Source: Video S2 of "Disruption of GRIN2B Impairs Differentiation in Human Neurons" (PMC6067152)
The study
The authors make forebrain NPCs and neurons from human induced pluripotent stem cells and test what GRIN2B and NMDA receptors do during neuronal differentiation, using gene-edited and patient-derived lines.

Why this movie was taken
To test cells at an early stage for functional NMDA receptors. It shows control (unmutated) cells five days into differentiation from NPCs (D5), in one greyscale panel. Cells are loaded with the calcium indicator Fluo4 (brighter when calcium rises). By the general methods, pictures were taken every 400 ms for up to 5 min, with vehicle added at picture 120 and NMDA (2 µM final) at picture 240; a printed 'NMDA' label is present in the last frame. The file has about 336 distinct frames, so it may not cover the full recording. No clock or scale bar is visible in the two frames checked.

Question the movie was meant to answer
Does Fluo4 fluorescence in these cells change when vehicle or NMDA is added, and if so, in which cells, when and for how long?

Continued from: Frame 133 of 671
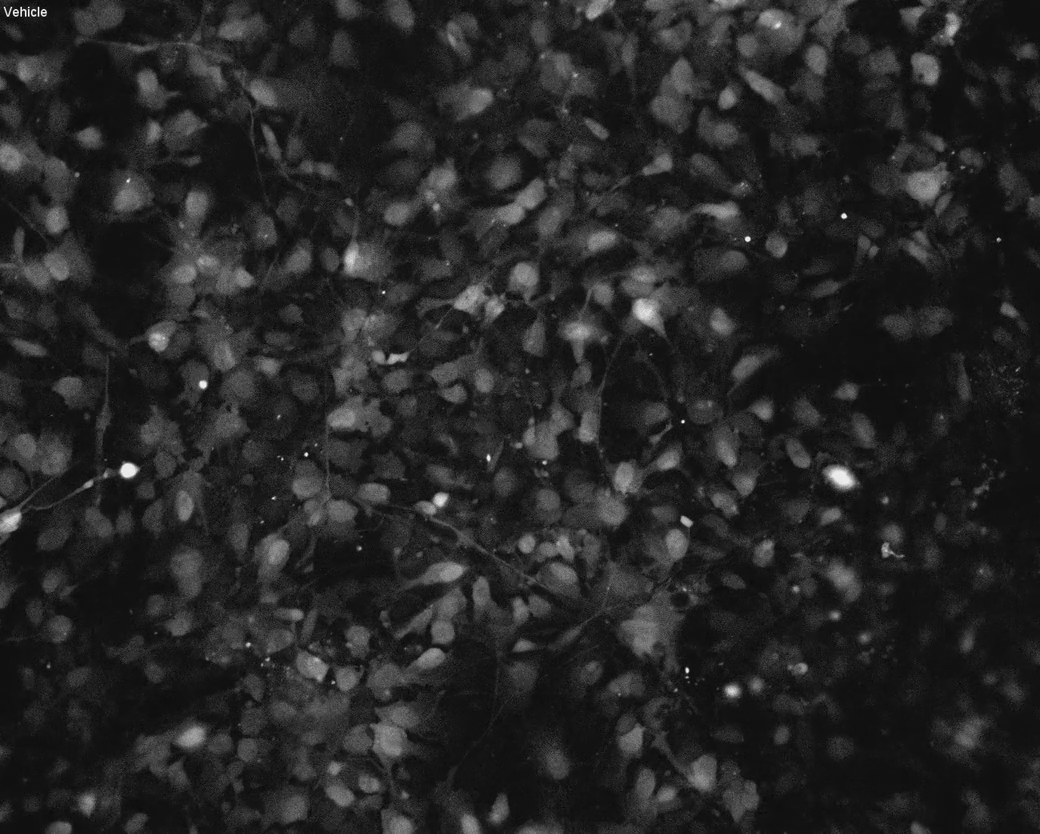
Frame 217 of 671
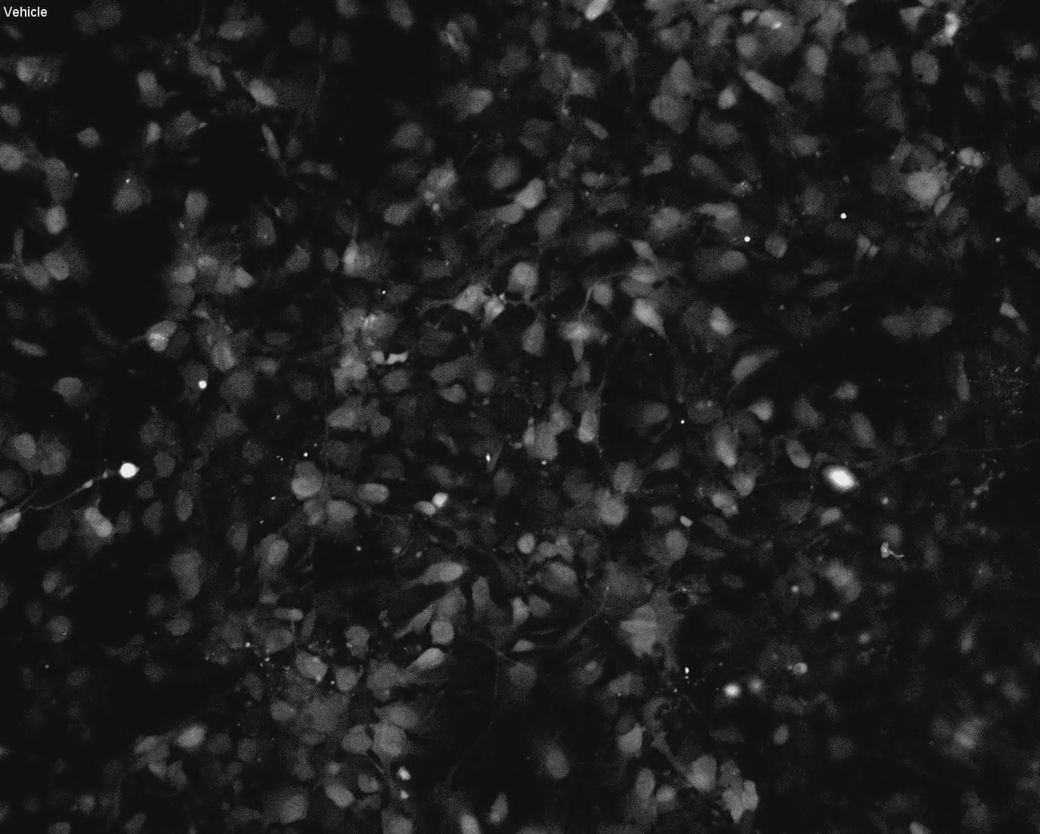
The young cells continue their asynchronous calcium activity, and about 40 s after the vehicle label they still show no shared response. The tapered cell above the culture's centre dims, brightens again, then declines over roughly 15–20 s. Its earlier long bright phase therefore probably involved renewed calcium entry or store release as well as slow clearance. A small rounded cell to its upper right rises and returns to near its starting Fluo4 level within about 20 s. Later, the two-lobed cell just below the very bright compact body on the left, which had cleared its calcium during the baseline, rises again.

The cells that rose with the vehicle addition are transient too: the spindle cell loses most of its signal within about 10 s of its peak, and the elongated cell above and right of centre returns to its starting level.

These staggered onsets fit each cell's own cycles of channel opening or store release, followed by pumping. A long, thin process becomes visible toward the right edge for some 15 s while nearby debris and cells stay equally sharp, which fits a calcium rise confined to that neurite. The culture also dims broadly, gaps included, so smaller declines cannot be read as clearance.

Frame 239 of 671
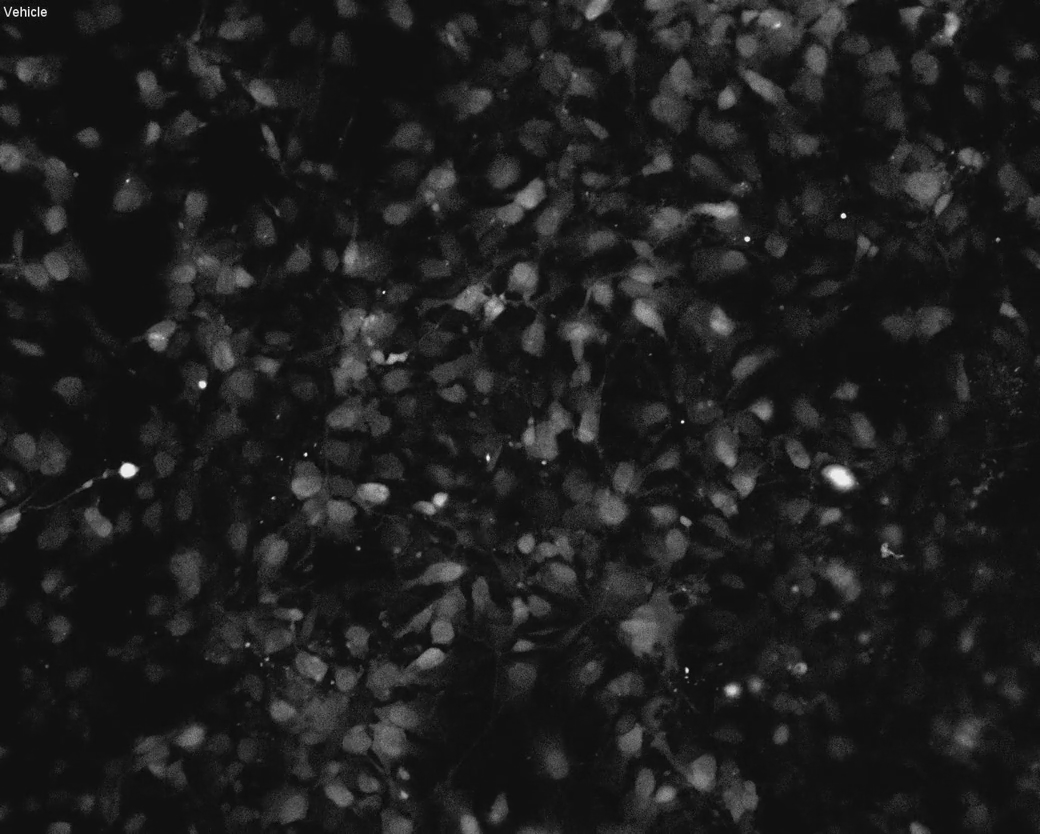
The young cells keep cycling calcium one by one, and as the vehicle period ends there is still no shared response. Over about 9 s, the two-lobed cell just below the very bright compact body on the left loses much of its raised Fluo4 signal, so its rise was a transient that pumps and stores are now clearing. Meanwhile an oval cell left of the culture's centre brightens steadily over about 6 s and is still rising, a small cell at the left edge does the same, and an elongated cell above and right of centre brightens abruptly, within the last 1–2 s. That last cell had a similar rise soon after vehicle, so it is probably firing repeatedly. Its fast onset suggests channel opening or rapid store release, but Fluo4 cannot tell these apart.

Most neighbours are steady. The long process near the right edge fades, as a neurite clearing its calcium would, although falling background light also hides faint structures now.

The last rise comes just before the planned NMDA addition, with "Vehicle" still displayed. It should therefore count as spontaneous, and if this cell stays bright later, that would not by itself show an NMDA response.

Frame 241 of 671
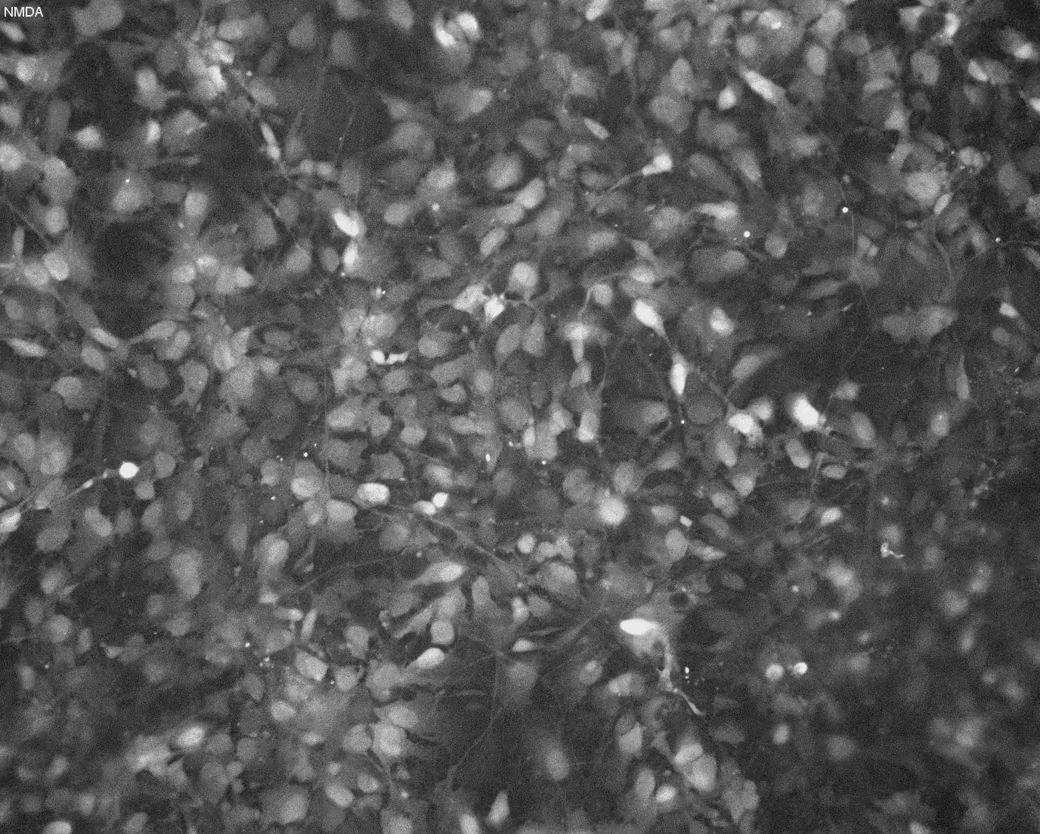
A scattered subset of the young cells now carries sharply raised calcium, just as the "NMDA" label appears. Tapered cells right of centre, one below another along a shared process, two compact cells beside them, a flat cell with a branching process in the lower culture and a spindle-shaped cell left of the centre brighten far more than their neighbours. Roughly 80 of about 700 sampled cell-body positions stand well above their level before vehicle, against one just after vehicle. This selectivity fits young neurons with working NMDA receptors, perhaps with voltage-gated channels amplifying the entry.

All this happens within about 0.8 s, fast for agonist mixing through a dish, though a pause in recording could have hidden earlier rises. The gaps between cells brighten too, so added light inflates the signal everywhere; cell outlines and debris keep their sharpness, so focus probably does not.

The very bright compact body right of centre has gone, uncovering a dim cell, and small bright bodies elsewhere have also moved, so these were probably loosely attached cells carried off by the fluid. A neighbouring attached cell, dim until now, is among the strongest responders and should not be confused with the lost body. Receptor-driven entry would be better supported if the responders stay bright as the background settles.

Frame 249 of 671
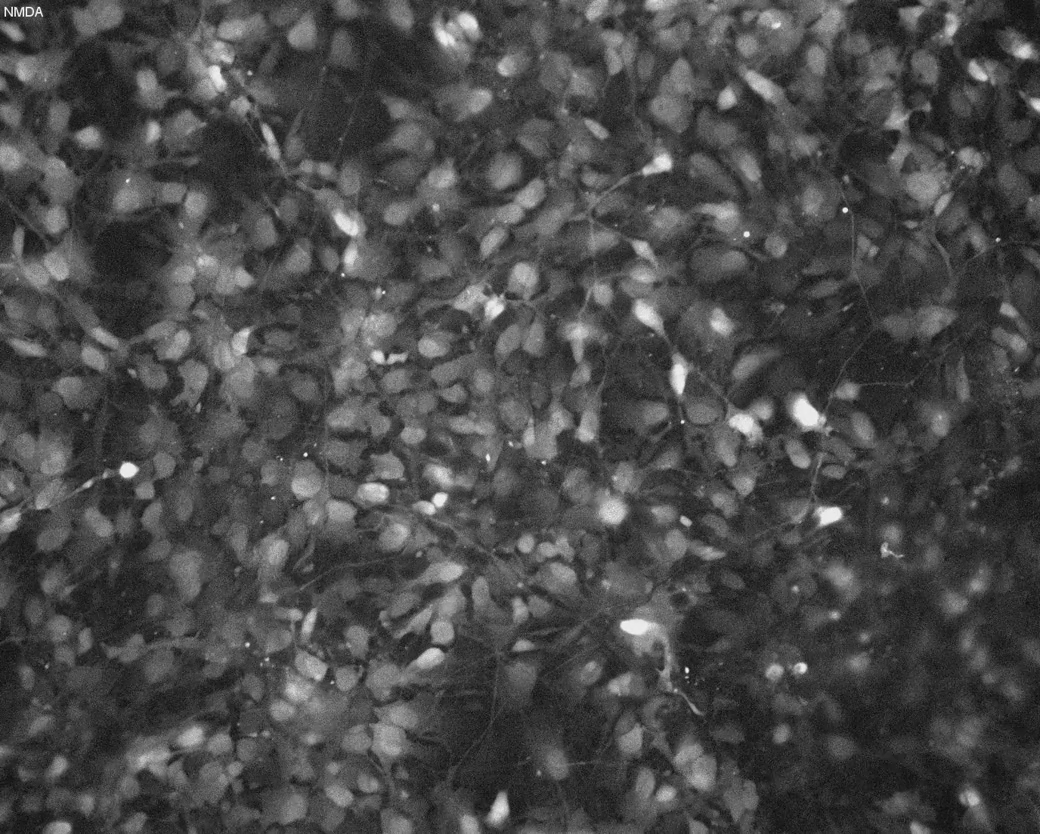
More young neurons raise their calcium in the first 3 s or so after the "NMDA" label appears, while those already bright hold or increase their signal. The tapered cells along the shared process and the flat cell in the lower culture stay far above their neighbours as the background dims, so added light alone cannot explain them. A small cell below the newly bright attached cell right of centre keeps rising over the whole interval. A tapered cell above the centre and a cell at the lower edge go from dim to bright, staggered as agonist mixing would predict.

This supports functional NMDA receptors in a subset, with sustained agonist keeping calcium entry ahead of clearance. Most compact cells have changed little so far, so they may have few surface receptors or blocked pores. Spontaneous transients remain possible for individual cells.

Long branching neurites become clearer toward the upper right while cell outlines stay as sharp as before, so calcium is probably rising inside these processes as well, as voltage-gated or NMDA receptor entry along a neurite would produce.

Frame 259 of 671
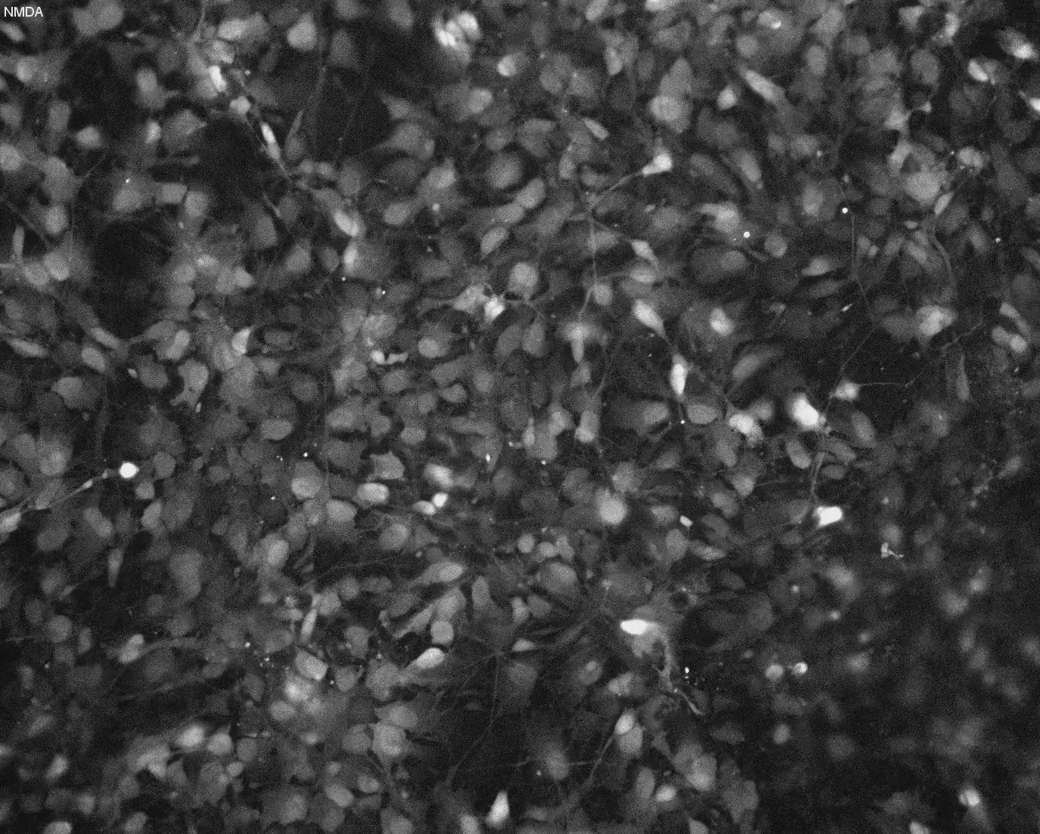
More cells join the calcium response, now about 7 s after the "NMDA" label, while most early responders keep theirs. The tapered cells on the shared process and the flat cell in the lower culture stay bright as the background dims, which fits continued receptor-driven entry roughly balancing clearance. The small cell with a long horizontal process, just right of the bright attached cell, gains Fluo4 signal over about 4 s, as does a broader cell above and to its right. A cell in the lower culture brightens nearly threefold along with its process, having shown nothing at the first contact with NMDA. These slower, staggered rises could reflect late agonist arrival, fewer receptors, or gradual recruitment of voltage-gated channels.

The spindle-shaped cell left of centre begins to fade, so its rise was brief. About 100 of some 700 sampled positions now stand well above their level before vehicle, a count that vehicle never approached. Many compact cells remain near their earlier level.

Without a blocker, spontaneous activity cannot be excluded for any one cell, but so many onsets within seconds make functional NMDA receptors in a subset more likely.

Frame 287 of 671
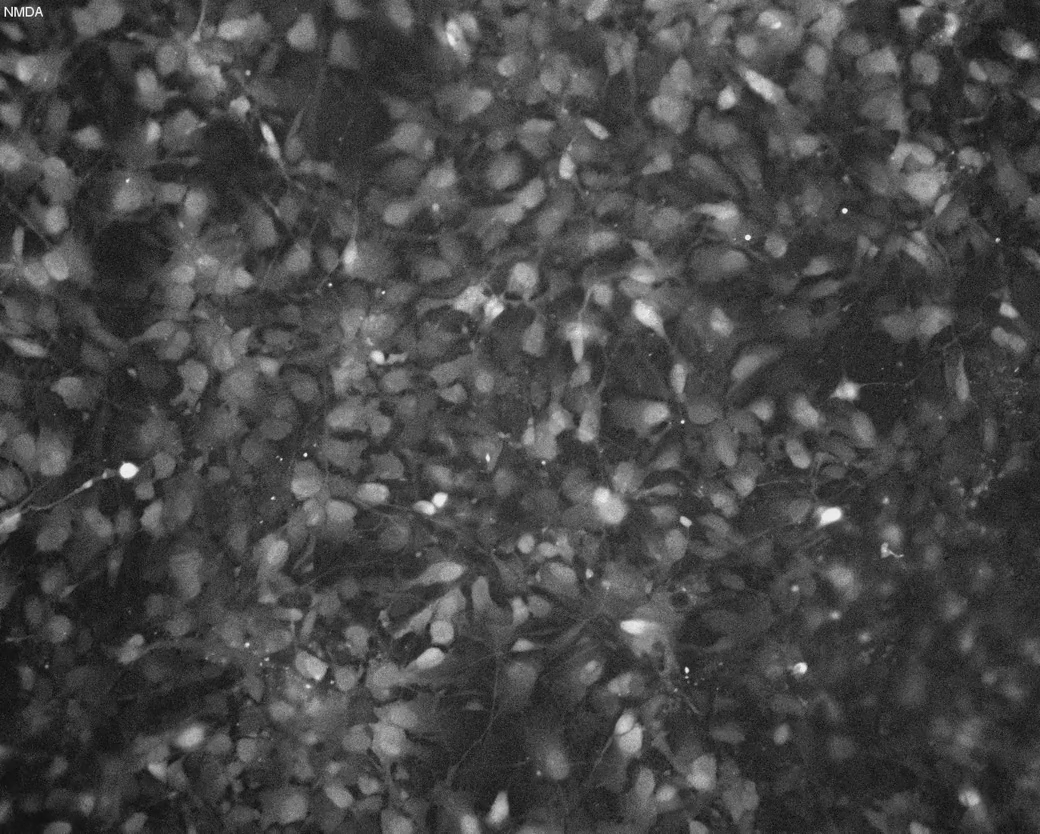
Most strong responders now clear calcium while a few hold it, roughly 19 s after the "NMDA" label. The bright attached cell right of centre and its neighbour lose most of their Fluo4 signal over several seconds, as does the spindle-shaped cell left of centre, followed by the lower tapered cell on the shared process and partly by the flat cell below. About two thirds of the cells that rose strongly have lost more than half of their gain. The upper tapered cell, the small cell below the attached cell and the one with the horizontal process stay bright, while a few cells near the right edge and above the centre brighten late.

If NMDA is still present, receptor desensitization or calcium-dependent inactivation, together with pumping, could produce such decays; spontaneous transients ending would look similar, but so many cells rising and falling almost together is unlike the baseline.

The gaps between cells brighten again without loss of sharpness, so background light or out-of-focus signal changes and weaker signals are uncertain; it cannot explain such selective falls. Mixed durations suggest that cells differ in receptor number, desensitization or clearance.

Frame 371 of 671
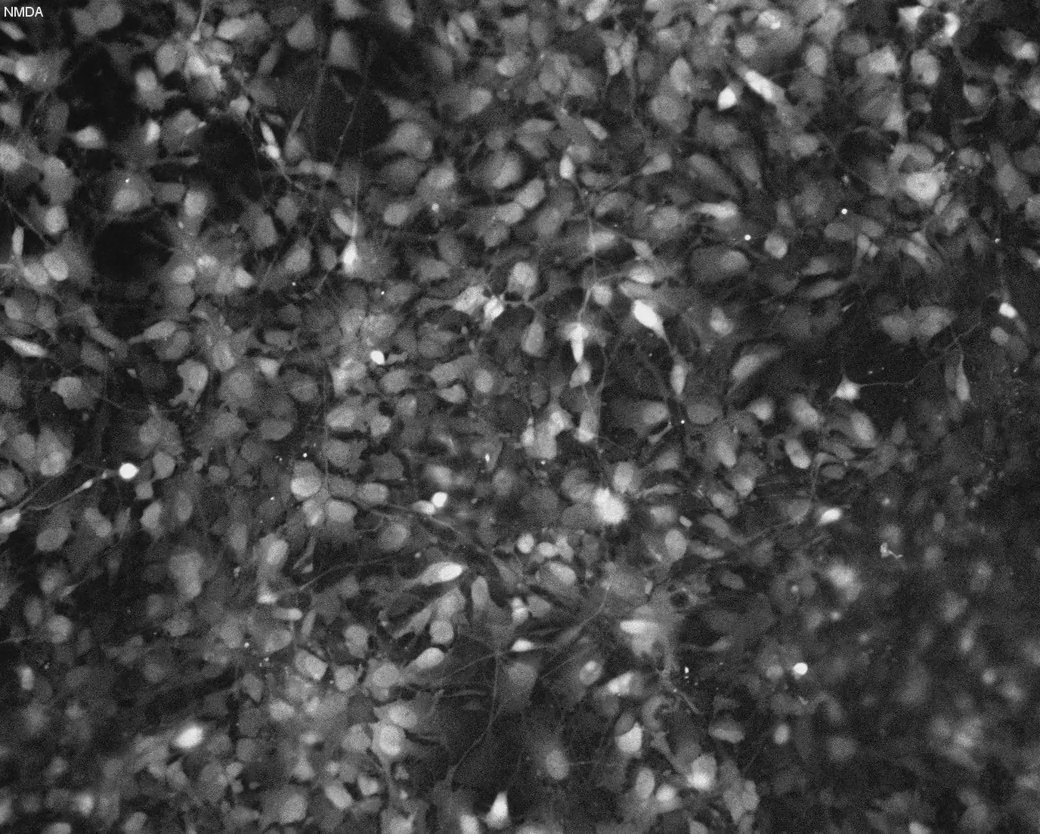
The young neurons first finish their initial response and then begin a second one, by about 50 s after the "NMDA" label. By about 25–35 s, nearly all strong early responders have dropped to less than half of their gain, including the lower tapered cell, and the small cell with the horizontal process dips too. Several then rise again at different times: the lower tapered cell within a few seconds, the spindle-shaped cell left of centre more slowly, and the horizontal-process cell to above its first peak. The upper tapered cell on the shared process stays bright throughout and gains further.

Repeated rises in agonist suggest oscillating entry and clearance, for example receptors recovering from desensitization, voltage-gated channels opening again, or stores refilling and releasing.

Meanwhile the culture as a whole joins in. The typical cell body climbs from near its level before vehicle to about one and a half times that level, and over half of all cells are clearly brighter while the gaps between them darken and sharpness stays the same. A slow, shared calcium rise therefore explains this better than focus. Gradual depolarization, slow receptor-driven entry or transmitters released by neighbours could drive it.

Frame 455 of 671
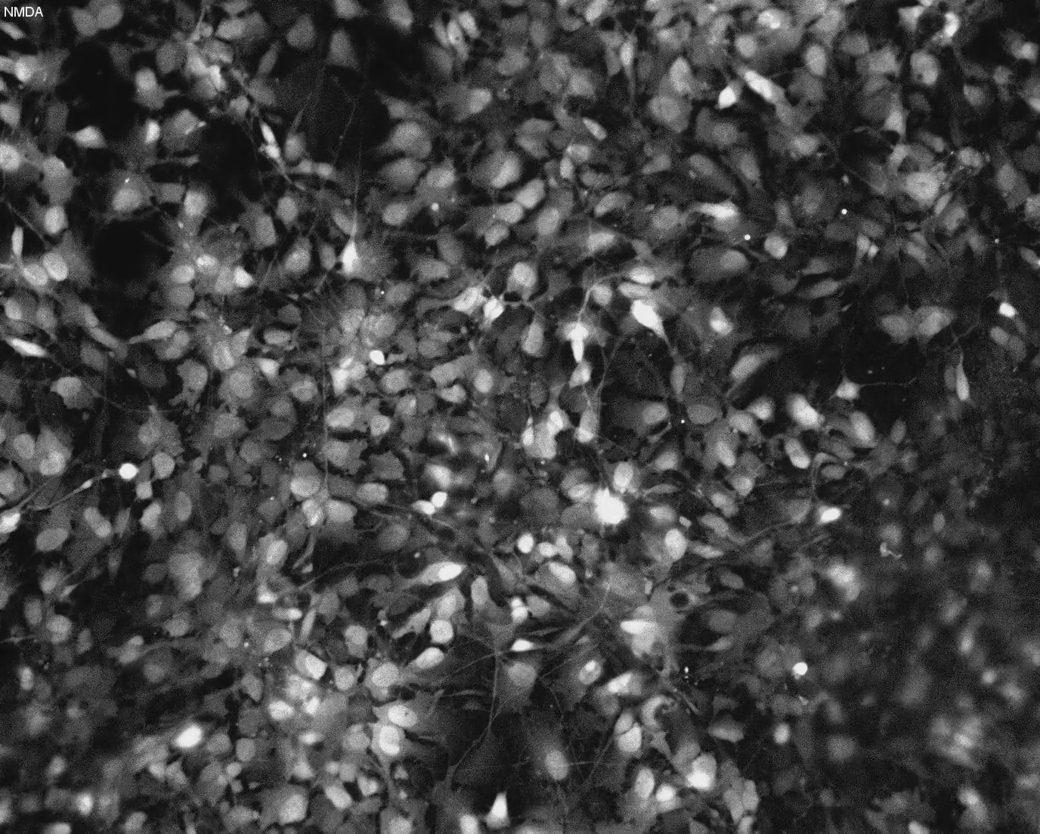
The slow calcium rise now involves most of the culture, about 85 s after the "NMDA" label. The typical cell body reaches nearly twice its level before vehicle, and about three quarters of the sampled cells, compact ones included, are clearly brighter. Rounded cells in the lower centre and the central bipolar cell, which had cleared its calcium in the baseline, are among them. The gaps between cells darken meanwhile, isolated debris right of centre stays nearly constant and sharpness does not change, so background, gain and focus cannot explain the rise.

Second responses continue within it. The bright attached cell right of centre and its neighbour, and cells along the lower edge, climb again over 10–20 s to most or all of their first peak, while the lower tapered cell and the tapered cell above the centre decline. The upper tapered cell reaches the top of the display range, so further changes in it would be hidden.

Compact cells are therefore not unresponsive, only slow. NMDA receptors at low density, depolarization opening voltage-gated channels, store-operated entry, or glutamate and ATP from neighbours could cause this; so late a rise is weaker evidence for direct NMDA action than the early, selective responses.

